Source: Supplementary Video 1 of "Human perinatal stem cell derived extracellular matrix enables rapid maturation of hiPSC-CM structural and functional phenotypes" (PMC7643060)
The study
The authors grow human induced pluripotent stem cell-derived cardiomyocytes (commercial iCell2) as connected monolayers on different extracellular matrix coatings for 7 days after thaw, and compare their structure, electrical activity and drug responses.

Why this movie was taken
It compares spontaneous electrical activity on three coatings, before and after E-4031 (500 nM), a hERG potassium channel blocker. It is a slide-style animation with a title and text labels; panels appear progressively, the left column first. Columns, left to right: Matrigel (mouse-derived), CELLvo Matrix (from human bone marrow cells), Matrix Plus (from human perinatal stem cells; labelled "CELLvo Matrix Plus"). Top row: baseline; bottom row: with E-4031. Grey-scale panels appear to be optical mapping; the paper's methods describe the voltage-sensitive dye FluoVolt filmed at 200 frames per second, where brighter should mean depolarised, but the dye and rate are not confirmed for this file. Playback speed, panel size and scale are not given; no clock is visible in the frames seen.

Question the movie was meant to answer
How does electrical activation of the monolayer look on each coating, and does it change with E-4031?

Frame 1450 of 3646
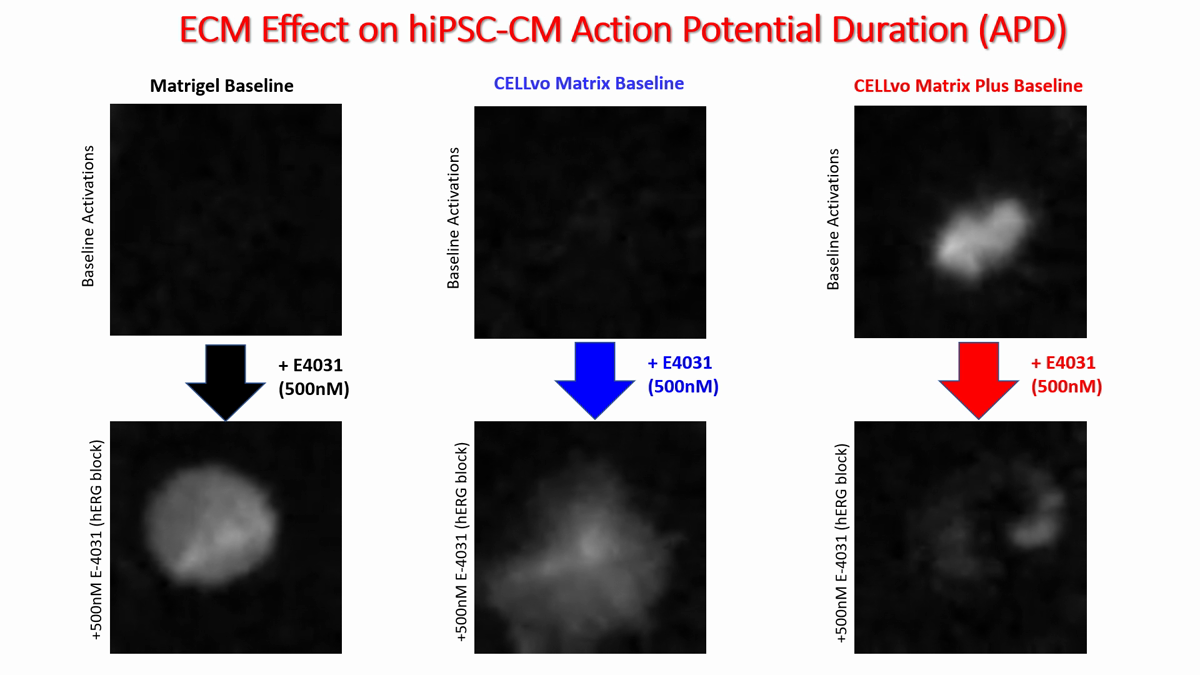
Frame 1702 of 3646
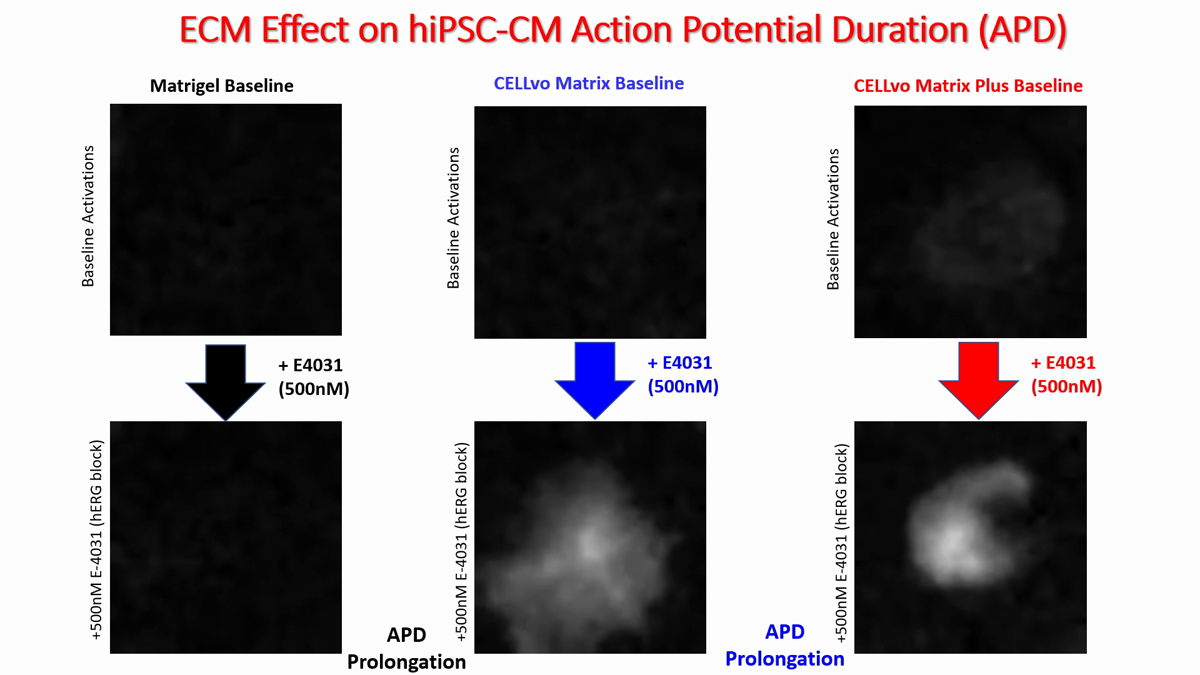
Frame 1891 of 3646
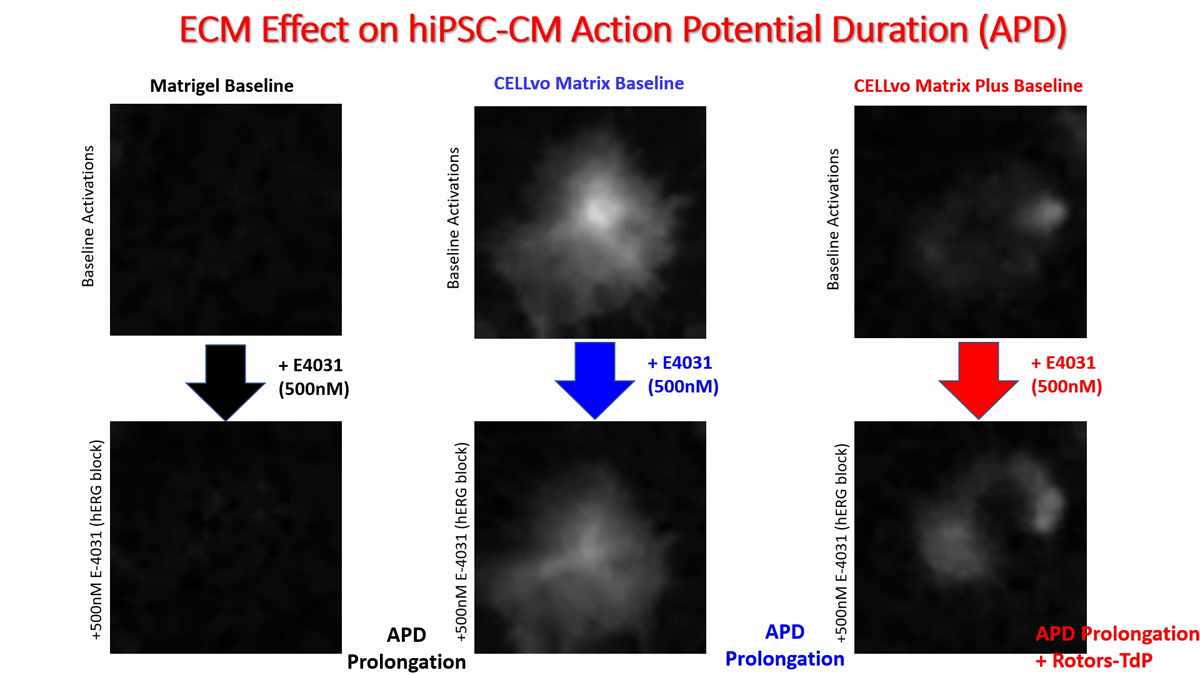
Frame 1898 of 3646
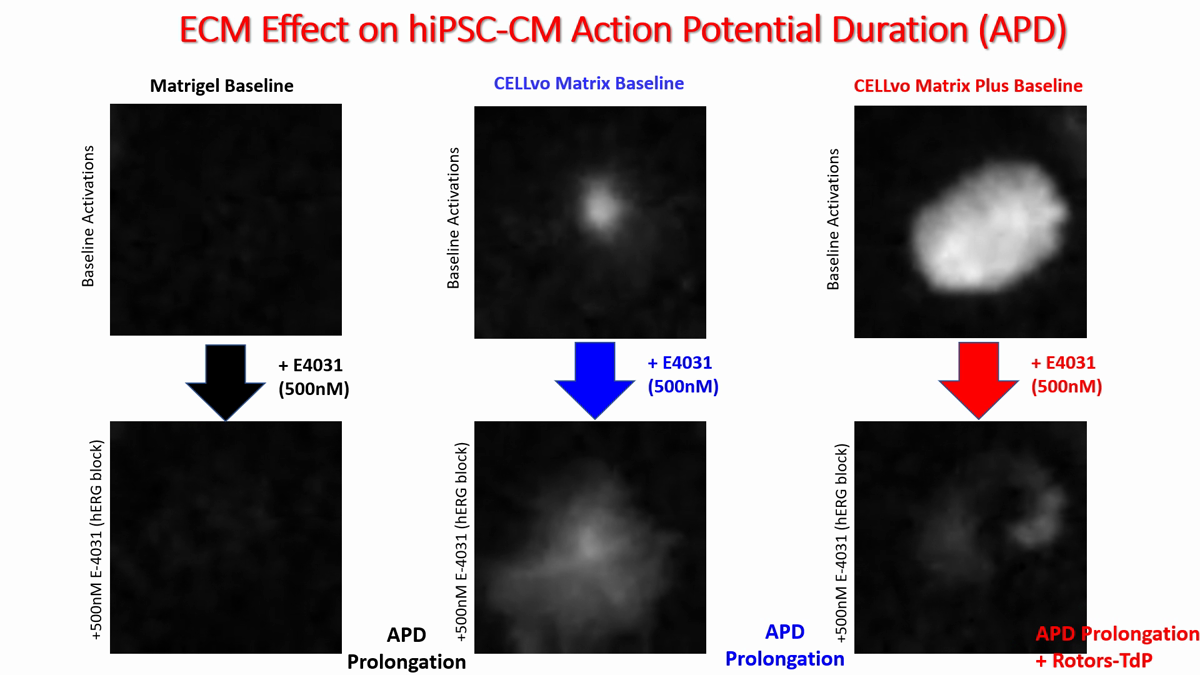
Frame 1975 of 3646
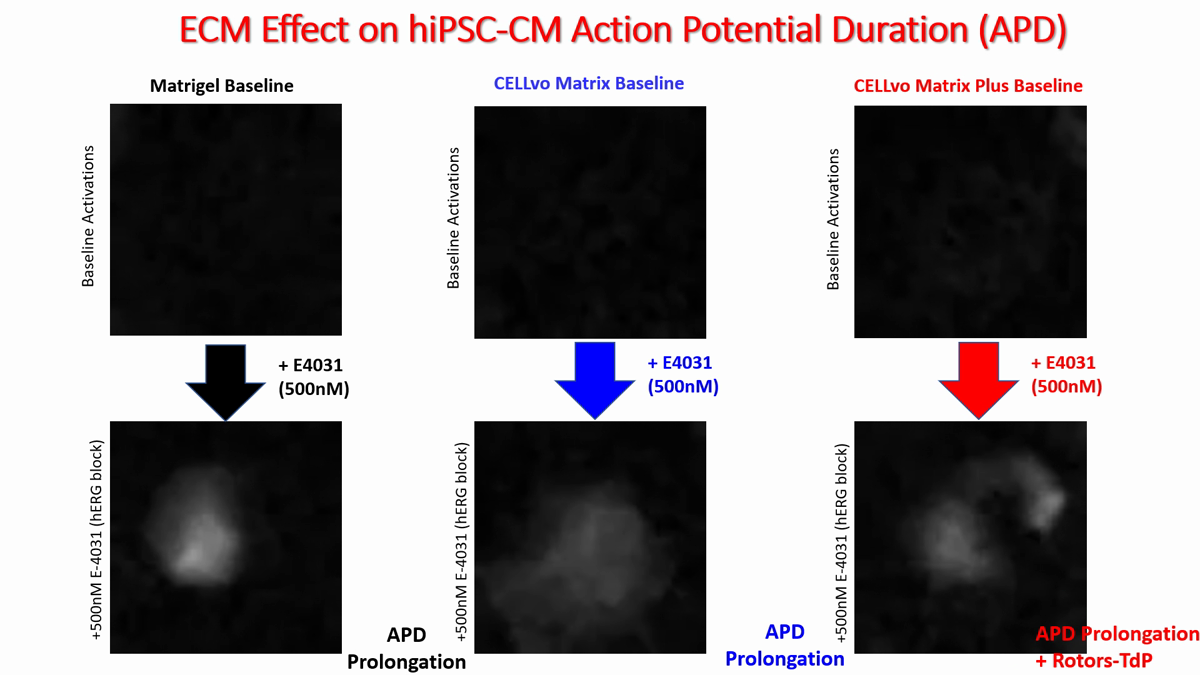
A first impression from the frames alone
A single wave circles a weakly depolarised but probably excitable core for about nine regular turns. The notes follow excitation from a broad patch, along an arc to a hook's tip, around a dark core and back every 56 frames, with no rest and no replay. Frames 1450 and 1898, eight periods apart, show almost the same hooked picture, which supports a stable circuit. Untreated cells fill the whole oval when they fire (1298, 1898), so the core is probably functional rather than a gap in the cells. The core may be held near rest or refractory by the curved wave. It is one sheet, and the file does not confirm that it is the same culture before and after drug. The authors label it a rotor, so the event is theirs; the weakly active core is the less explained part.

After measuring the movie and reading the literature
Drug-induced rotor circles a dark but excitable core
In one heart-cell sheet given a potassium-channel blocker, a single wave turned about nine times around a nearly fixed spot that looks dark, although the matching spot fired fully before the drug; the authors already report such rotors, and a quiet-looking pivot is expected of any rotor.

The tests that would settle the core (pacing, washout, raw fluorescence, replicate treated sheets) cannot be run on these files. What follows is one sheet over nine turns.

The first reader saw one wave circling a dark centre in the E-4031-treated Matrix Plus sheet. That is correct. Hook, arc and broad patch follow one another without a pause, with a period of 56.3 file frames and 9.3 turns before the clip freezes. The other five panels replay every 602 frames, but the rotor panel stops before one loop and its turns are not copies.

The phase map the reader asked for gives a clear answer. One phase singularity sits inside the sheet. It is found near the same place in 70 of 70 testable frames, wandering about 1 px in a sheet about 25 px in radius, and phase advances one full turn on three rings. The control needs care: the Matrix Plus baseline shows fleeting singularities in 18 of 81 frames, but none stays in place, at most 10% of frames against 99% for the rotor. A repeated focus with partial block would not give this.

The core is probably made of excitable cells. In 5 of 5 baseline beats, some of them replays, the matching spot is as bright as the sheet or brighter, with or without aligning the two ovals. The outlines overlap at about 0.95, much better than with other coatings, but only after a real shift of about a tenth of the panel. So the same well is likely, not shown.

What cannot be kept is that the core is weakly depolarised or held near rest. Around any phase singularity, neighbours are at opposite phases, so blur and filtering cancel the swing. A synthetic full-amplitude rotor, blurred within what the sheet edge allows, gives the central swing seen, although the real dip is somewhat broader at moderate blur. The examined panels also sit near zero at their minimum, as they would if each pixel's minimum had been subtracted; a core fixed at an intermediate voltage would then look just as black.

The paper reports the event: stable rotors in 6 of 6 Matrix Plus monolayers, citing this movie, with a trace in Fig. 2A. Figs 2 and 3 contain no core map. An unexcited core is stated as standard in PMC5509676. E-4031 spirals, including anchored ones, are in PMC5715012, which links fixed centres to monomorphic tachycardia and meandering ones to torsades. The 'TdP' label therefore fits this nearly fixed rotor poorly: a caveat from one sheet, not a discovery. Video 2 cannot test repetition.

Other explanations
1. Firing focus with partial block: against, a full 2-pi phase turn on three rings with near-even steps, and a hook tip that runs back into the patch on the turns viewed. About 2%.
2. Anatomical hole or dead cells: against, full baseline brightness at the core in 5 of 5 beats and a smooth amplitude dip. For, the pivot barely moves, as if anchored; damage during drug exposure or a different well cannot be excluded. About 15-20%.
3. Looped or spliced clip: rejected for the rotor panel, true for the other five. About 1%.
The next two concern only why the core looks dark and are compatible with a rotor.
4. Optical or software averaging plus baseline subtraction as the dominant cause: reproduces the central swing, not fully the 3-8 px profile. About 40%.
5. Core truly held near rest or refractory, as the reader proposed: not distinguishable here from a steady intermediate voltage. About 20%.

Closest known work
PMC7643060 (opened at passages; Figs 2 and 3 viewed): same event, a stable rotor after E-4031 on Matrix Plus, 6/6; no core analysis found.
PMC5715012 (opened at passages): E-4031 spiral-wave re-entry in 3D hiPSC heart sheets, separating anchored centres (monomorphic VT-like) from meandering ones (TdP-like). Same: drug-induced spiral, including the anchored form. Differs: multilayer with non-myocytes, mainly motion imaging with voltage dye support; pure sheets gave no TdP-like waveforms.
PMC5509676 (opened at passages): hESC atrial sheets with paced stable rotors, optical mapping and Scroll; says rotors turn 'around an unexcited core, or phase singularity' and that the region near the core is known to be electrotonically depolarized. This already covers the core. Differs: paced, atrial, drug added later.
PMC8494009 (opened at passages): general account of rotor cores, singularities and phase defect lines in simulation and rabbit heart.
LEFT AS NEW: only the numbers for this one sheet (singularity drift of about 1 px; core site bright before drug).

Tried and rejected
Folded maximum-upstroke map: failed (constant value), not used. A mean-level argument that the core is truly near rest was dropped, because per-pixel minimum subtraction would give the same result.
Measurements against or weakening the reading: the frame-by-frame test marks transient singularities in 18 of 81 Matrix Plus baseline frames, so only persistence separates rotor from control; the treated and baseline fields differ by about a tenth of the panel; blur alone reproduces the central swing.
Real-time cycle length was not claimed: playback rate is unknown and the movie's Matrix Plus baseline has about 4 beats per loop against 7 in the Fig. 2A trace, so it is probably not the plotted recording. Brightness between panels was not compared as voltage, as both reach near full display range.

